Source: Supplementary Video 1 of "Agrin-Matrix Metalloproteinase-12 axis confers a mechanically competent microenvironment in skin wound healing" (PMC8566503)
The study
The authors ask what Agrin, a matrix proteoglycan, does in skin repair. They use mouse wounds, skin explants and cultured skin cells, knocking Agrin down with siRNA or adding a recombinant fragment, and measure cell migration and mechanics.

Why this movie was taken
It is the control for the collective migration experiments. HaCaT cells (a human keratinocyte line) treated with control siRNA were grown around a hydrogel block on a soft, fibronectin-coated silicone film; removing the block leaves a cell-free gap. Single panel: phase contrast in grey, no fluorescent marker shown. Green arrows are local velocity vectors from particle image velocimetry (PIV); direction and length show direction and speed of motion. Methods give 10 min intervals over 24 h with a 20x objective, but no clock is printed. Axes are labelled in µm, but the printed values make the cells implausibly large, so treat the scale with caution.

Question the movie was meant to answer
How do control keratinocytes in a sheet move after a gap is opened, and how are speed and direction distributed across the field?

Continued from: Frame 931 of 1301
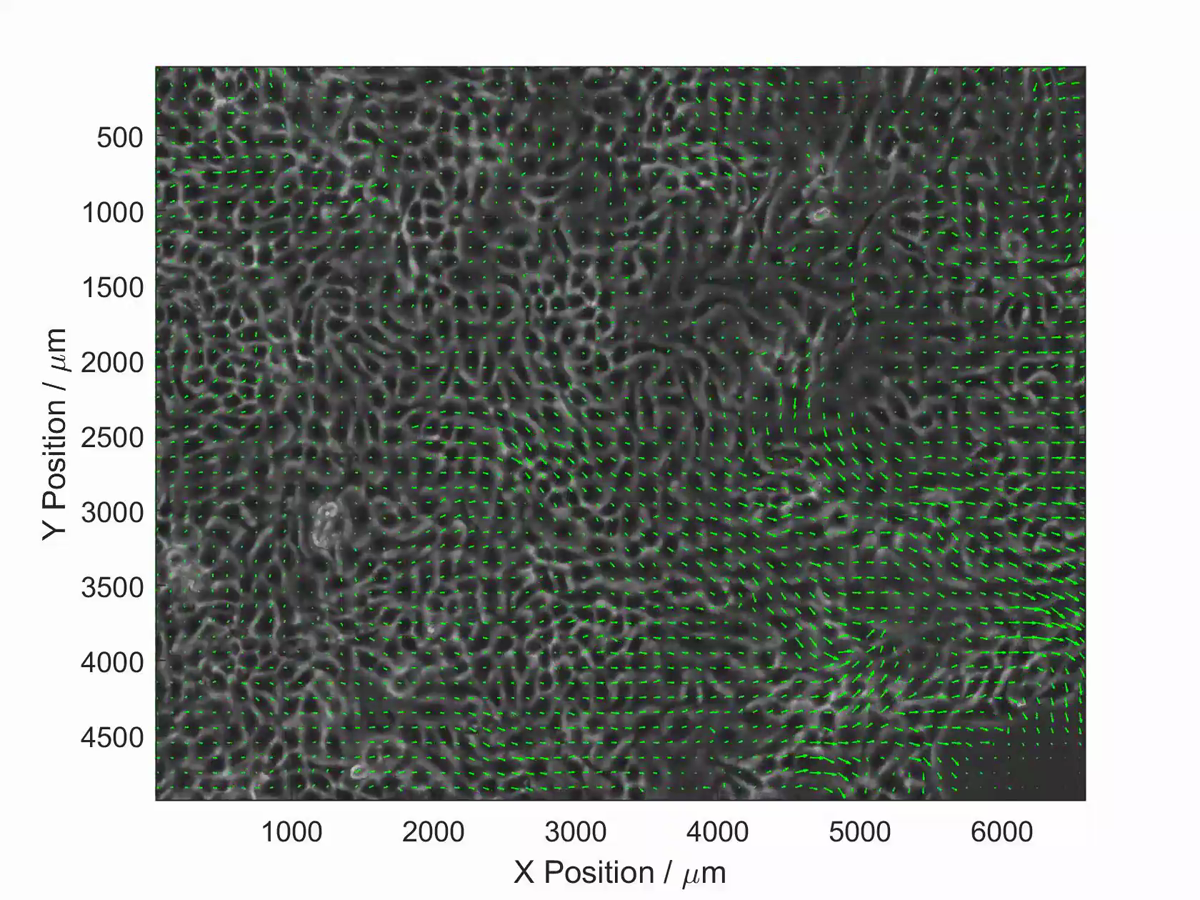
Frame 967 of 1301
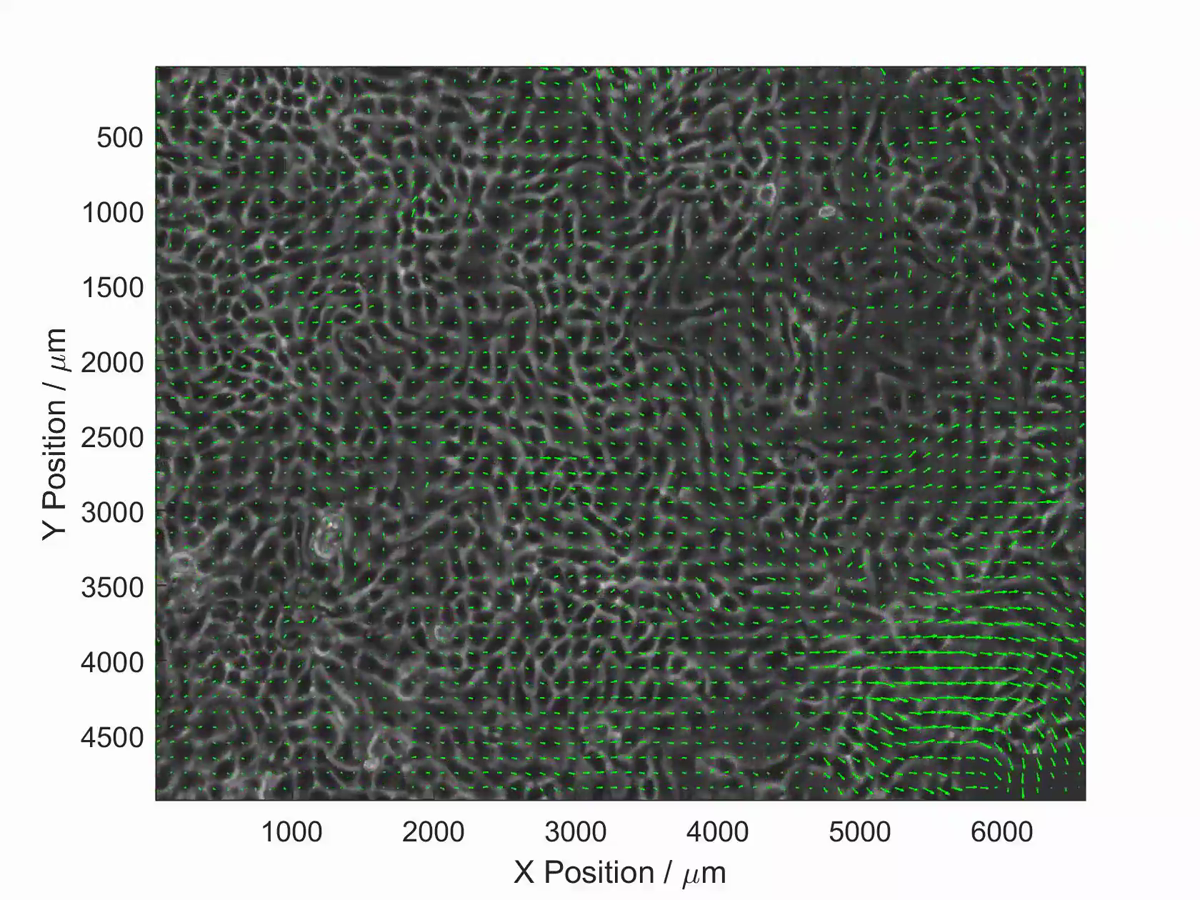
The keratinocytes nearly close the last visible part of the gap: the slowdown I described was only a pause. Cells at the flank rim first turn obliquely into the remaining space. Fast motion then builds around the shrinking corner as a stream several cells deep that runs mostly forward, only partly turning into the corner. Rim cells and the followers just behind them dip and recover almost together, so recruitment through cadherin junctions, if it acts here, is quick and short-ranged; release of the earlier crowding could also contribute.

The recruitment stops short of the rear. The deep bright cell and the refractile body barely move, so tissue behind the stream should be under stretch; a flatter, low-contrast patch opening there supports this. The compact rim cluster is carried into the gap without forming a long, smooth rim, which suggests crawling more than closure by an actin cable.

In the slow upper sheet, outlines beside the flat region draw into a persistent narrow loop, perhaps a strained cell. Another cell rounds up there, possibly for mitosis, but no division is resolved.

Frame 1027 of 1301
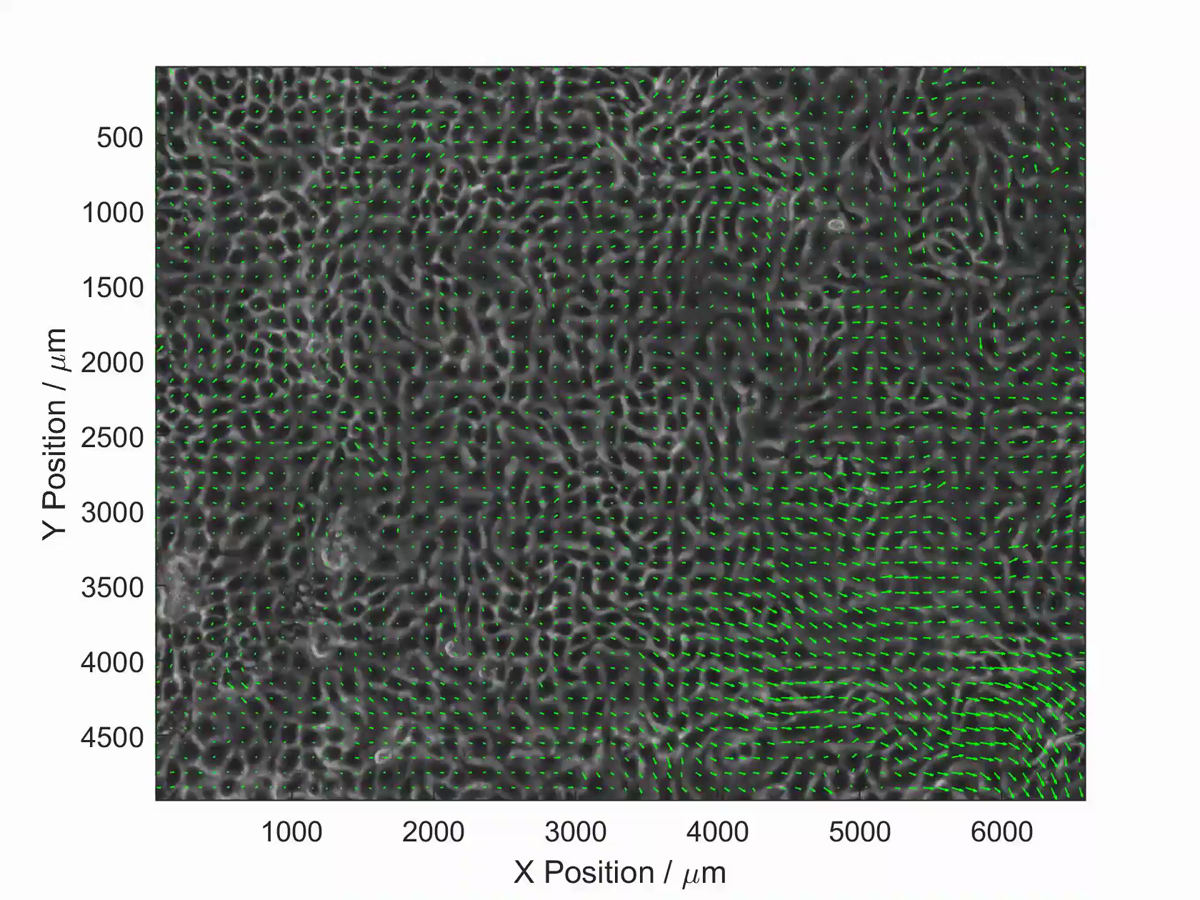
The keratinocytes fill the last visible corner of the gap, yet they keep flowing through it. Cells from the flank and lowest margin converge on the remaining substrate and cover it about halfway through. Flow across that corner stays fast afterwards, three to four times the sheet average, and swings from mainly forward to markedly oblique, while a slower band many cells deep follows behind. The true front has probably left the field and still pulls, because contact with an opposing sheet should slow the cells, though residual polarity or relaxing tension could also sustain flow.

Cell outlines reappear in the flat patch I read as stretched, and across much of the flat upper region, so followers probably refill thinned tissue, although focus may contribute. The deep bright cell and refractile body still barely advance, so recruitment fades toward the rear.

The narrow loop disperses. Near its former position, outlines fan around a new flat spot, perhaps local contraction or cell loss. Behind the lowest margin, a long-rounded cell briefly looks paired, possibly dividing.

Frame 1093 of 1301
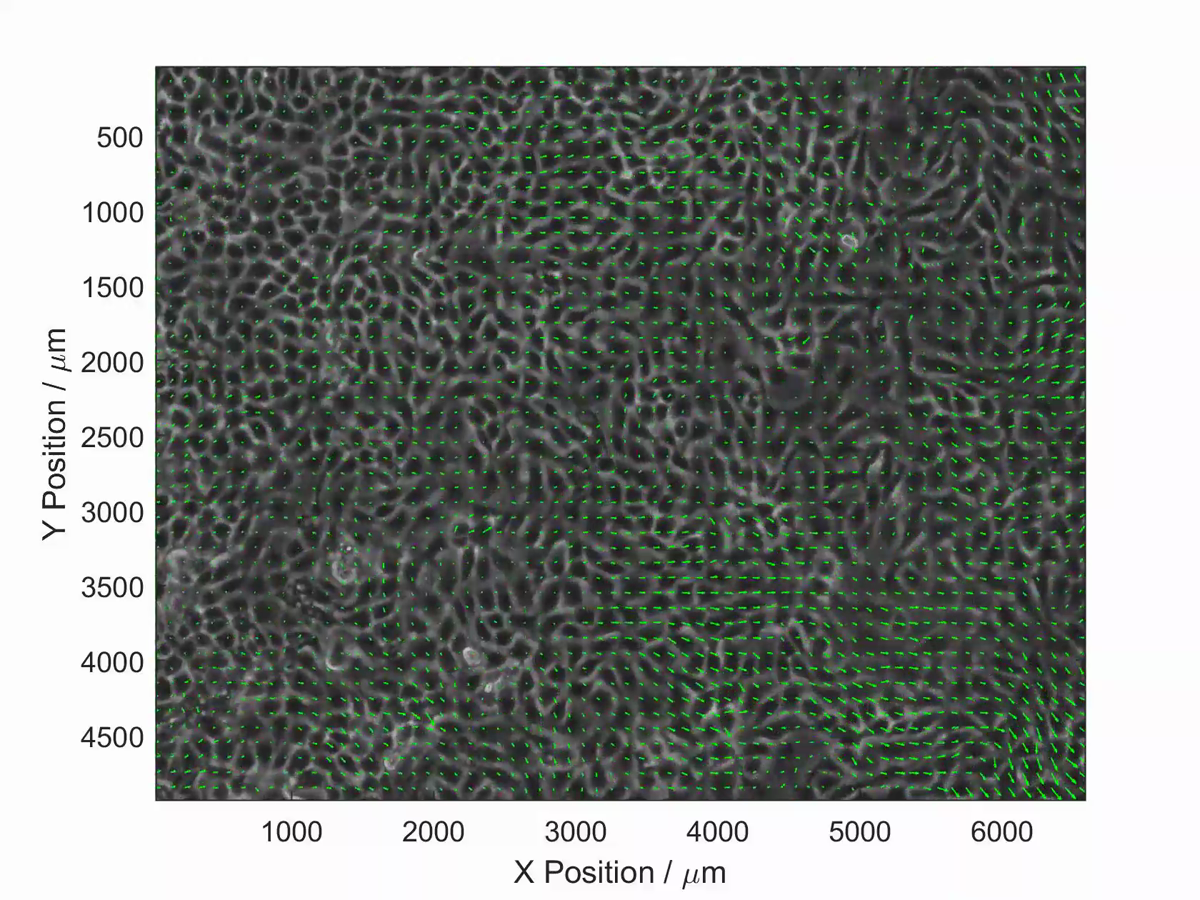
The keratinocytes turn their fast flow further along the wound, then slow. Motion in the filled corner, already oblique, swings to about 60 degrees from the original forward direction at the field's edge and eases back slightly, while the broad forward band behind it loses about a third of its speed. Cells may be steering toward free space outside the field, or sliding sideways after meeting resistance there; the turn makes my earlier case for a front still pulling straight ahead less secure.

A separate forward stream in the upper sheet holds a steady, modest pace and becomes conspicuous only because the rest slows, so motion is divided into local domains. The refractile body and deep bright cell advance only slightly, confirming weak recruitment at the rear.

Between these zones, cells draw into long outlines across the forward flow, and a flat patch persists near the former radiating spot. Uneven tension or local compression probably reshapes them. The cell I suspected of dividing stays bright and irregular, which weakens that reading.

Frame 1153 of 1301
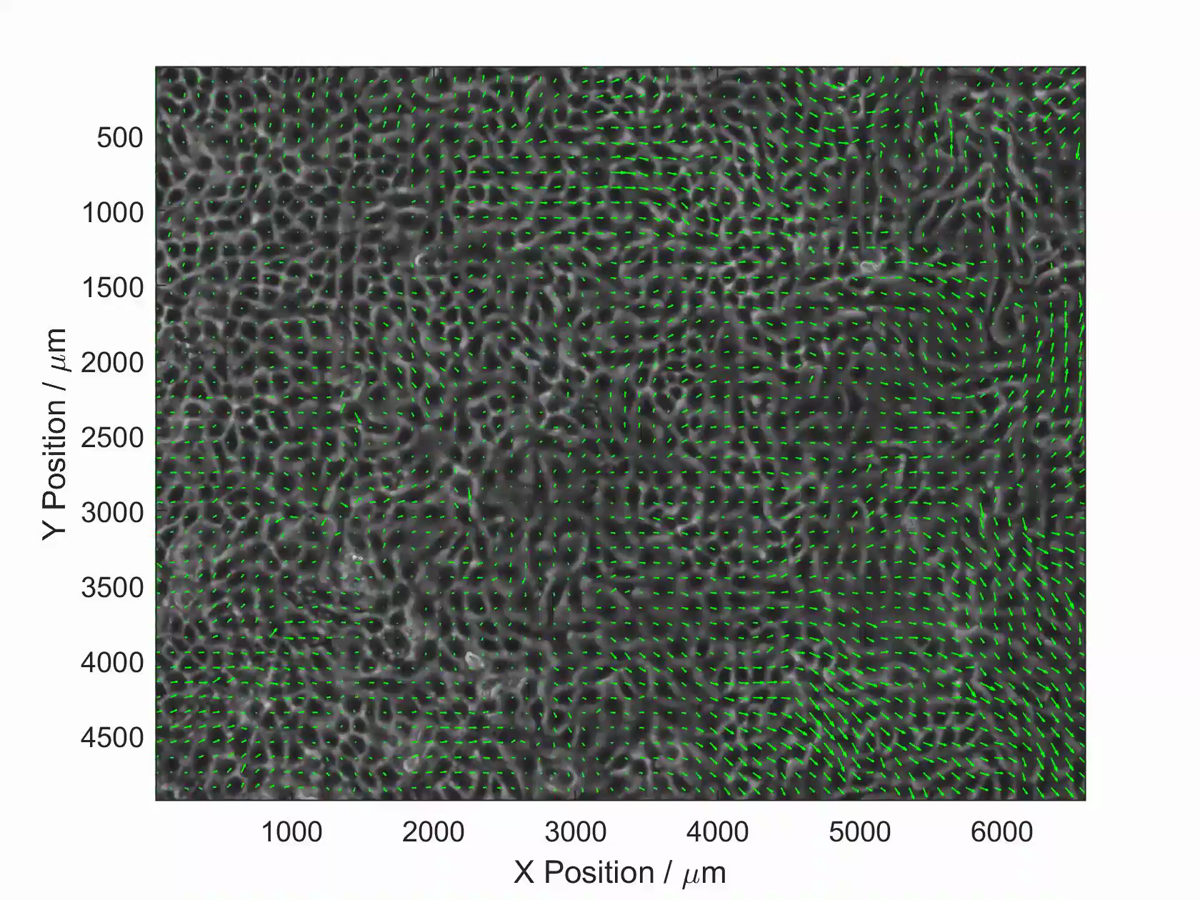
The keratinocytes go on slowing, with only a brief revival behind the filled corner. The band there quickens by about a third, turns oblique, then falls back, while flow in the corner itself drops by about 40%. Arrow lengths are rescaled in each image, so the stream looks more vigorous than it is. A pulse inside a decelerating sheet fits local release of tension or a short bout of alignment, and gives little sign of recruitment spreading inward from a rim.

Cells near the field's edge increasingly diverge: the lower group moves obliquely toward the lower corner, whereas a group farther up turns along the wound in the opposite direction. Cells probably fan toward free space or slide around resistance outside the field. The slower tissue between them should be under tension.

The upper sheet keeps its steady forward drift and carries the refractile body obliquely by more than a cell diameter, farther than in the previous interval. Beyond it, long, curved outlines persist, probably cells sheared between domains. Outlines replace the flat patch near the former radiating spot, suggesting refilling. The rear creeps at an almost constant, very low speed, with only a slight rise in one deep corner.

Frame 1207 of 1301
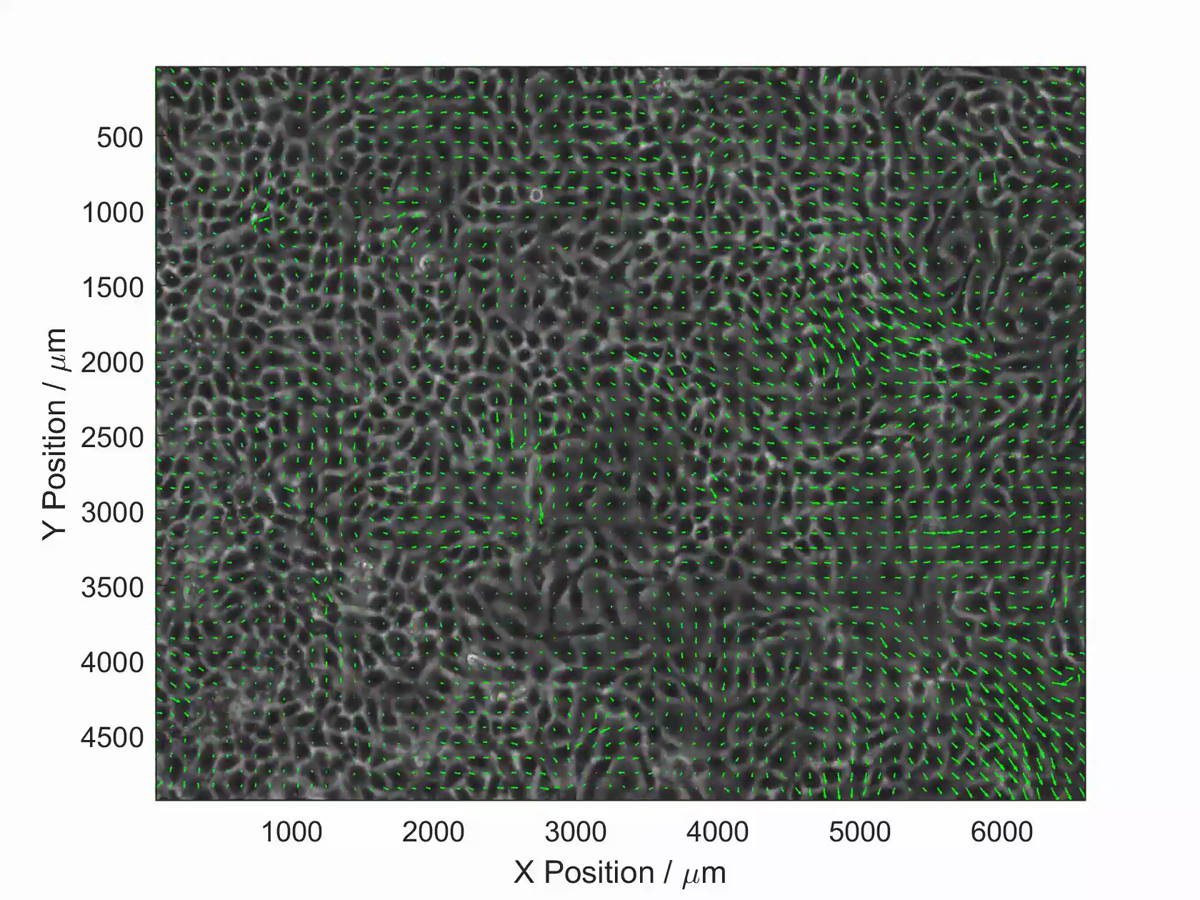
The keratinocytes resolve the split at the field's edge: the group running along the wound, away from the lower corner, fades early, and flow there becomes weak and mostly forward. The lower stream first stays broad, many cells deep and oblique, then loses its rear part and contracts to a compact, fast patch at the corner. Followers disengage first, as if traction is no longer passed back through junctions or stored tension has run down.

A second burst rises in the upper sheet, well behind the edge, and heads obliquely forward as the lower stream narrows. It lies beside the curved, elongated outlines, so it probably shears or compresses them. With slow tissue between the two patches, local triggering looks likelier here than a wave travelling inward from the front.

The rear's late forward motion dies away, and the refractile body and bright deep cell stay almost fixed. Just ahead of them, low-contrast tissue resolves into long, curved outlines, probably cells stretched between still and moving domains. A ring-like body also appears in the upper sheet, perhaps a rounding cell; no division is resolved.

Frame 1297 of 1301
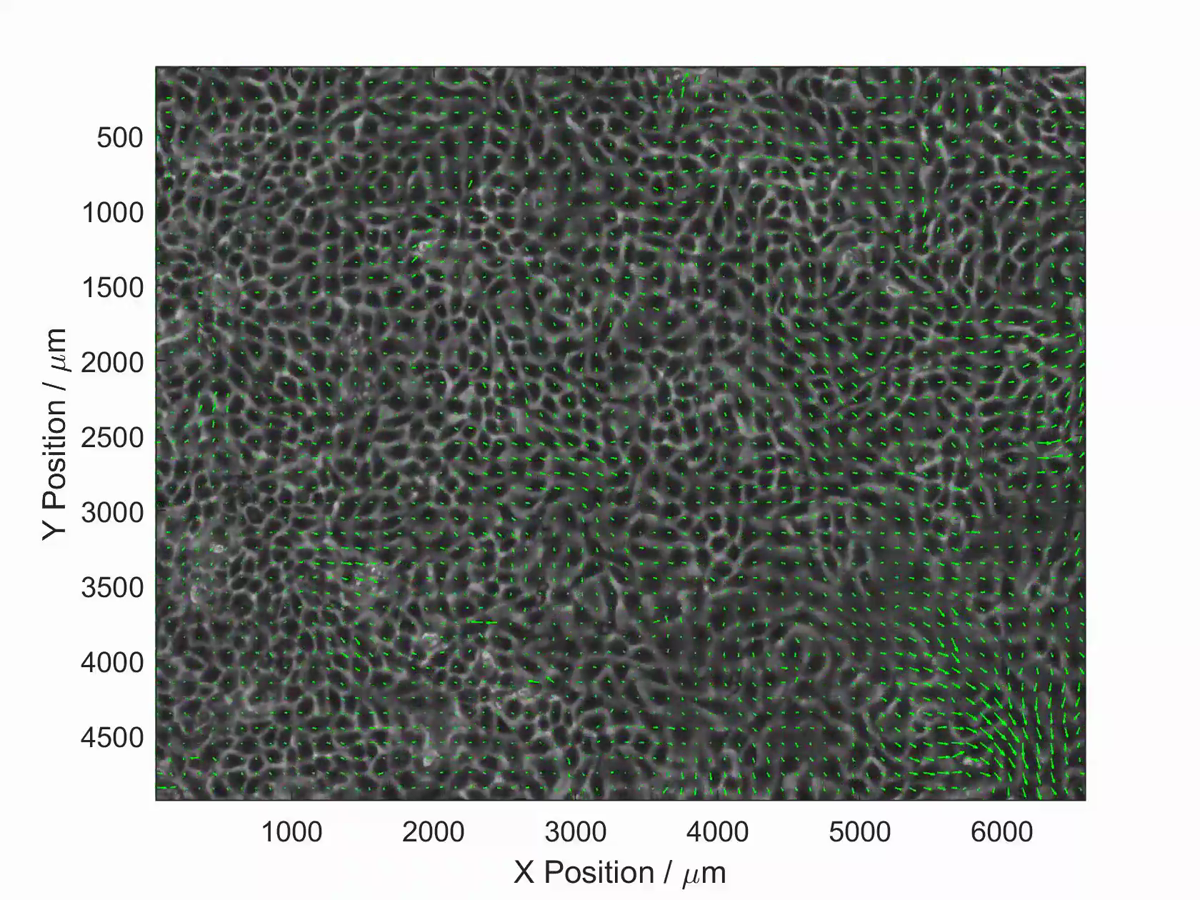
The keratinocytes end the movie nearly arrested, with movement confined to small residual domains. Average speed is now about an eighth of its early peak, so cells shift only a small fraction of a diameter per time step. The rear third of the way back has packed visibly: about a third more cells fit the same area there than at mid-movie. Crowding by division and inflow is the likeliest brake, since rising cell number jams and slows other epithelial sheets [PMC5990758], although loss of the free edge could also remove the drive.

Within this slowdown, the upper burst loses about half its speed. The lower-corner patch weakens, then partly recovers at the field's edge, where cells still move several times faster than average and obliquely along the wound. They are probably steered toward remaining space or deflected by resistance outside the field, though opposing-sheet contact cannot be seen.

Where the forward stream meets the slow tissue ahead, a column of small, bright, tightly packed cells forms, probably from local compression. Elsewhere compact outlines replace the curved, elongated cells in the upper sheet and much of the deeper flat region. The ring-like body disappears without a resolved division.

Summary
HaCaT keratinocytes close a gap as a connected sheet. Cells probably pull on fibronectin through integrins and pass tension through cadherin junctions, though no force or junction was imaged. No clock is shown. The movie plays as about 217 equal steps with some early images missing: frame 493 falls near 9 h and frame 1027 near 19 h if it spans 24 h, or near 14 and 28 h at 10 min per step. The opening images (1–55) are probably out of focus; a second control of the study opens the same way.

Patchy motion merges into aligned flow by frame 223, fastest several rows behind the rim. Speed peaks near frame 240, at about a third of a cell diameter per step, and the whole visible margin advances by 385. A broad bulge leads at 493. Fast motion then shifts between the upper edge and lower flank, and the last open corner is covered by about 1003. The sheet slows throughout the second half and is nearly arrested and densely packed at 1297.

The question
The movie answers this largely in relative terms. Control cells move as transient domains several to many cells wide, not as single leaders or one uniform stream. At onset the interior is faster than the rim (121–217); from about 307 the rim and the cells just behind it are faster and speed fades toward the rear. Direction turns from oblique to mostly into the gap by 385, but cells fan outward at bulges and slide along the wound elsewhere. After the corner fills, its flow stays fast for a while and bends along the wound (1027–1093), then weakens.

Arrow lengths are rescaled in each image, so they show direction and local contrast, not changes of speed over time. The spatial scale is uncalibrated, the front leaves the field, and control cells alone cannot show what Agrin contributes.

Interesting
1. Migration starts behind the edge. Interior cells move toward the gap about twice as fast as rim cells around frames 121–163, and the gradient reverses later. Confidence is fairly high for the pattern, low for its cause: neighbour alignment or pushing from behind. Traction microscopy, Rac or ERK reporters, and a sheet with no gap could separate these.

2. The sheet slows about eightfold from its peak as the rear packs, with about a third more cells per area at 1297 than at 775. The second control also slows and packs. Three rounded cells become pairs between 697 and 709, so division contributes, but inflow and loss of free space may too. Nuclear tracking with and without a proliferation block would test jamming.

3. Bursts repeat along the rim, but backward waves are not established. Rim and followers vary together within about five cell rows, with a delay of at most one step, and no consistent delay appears deeper. Finer time sampling and α-catenin depletion could test for a wave. Rim cells also repeatedly narrow along the edge, then become compact (493, 775, 931), possibly through tangential tension or squeezing from behind; laser cuts along the rim and live myosin would help.

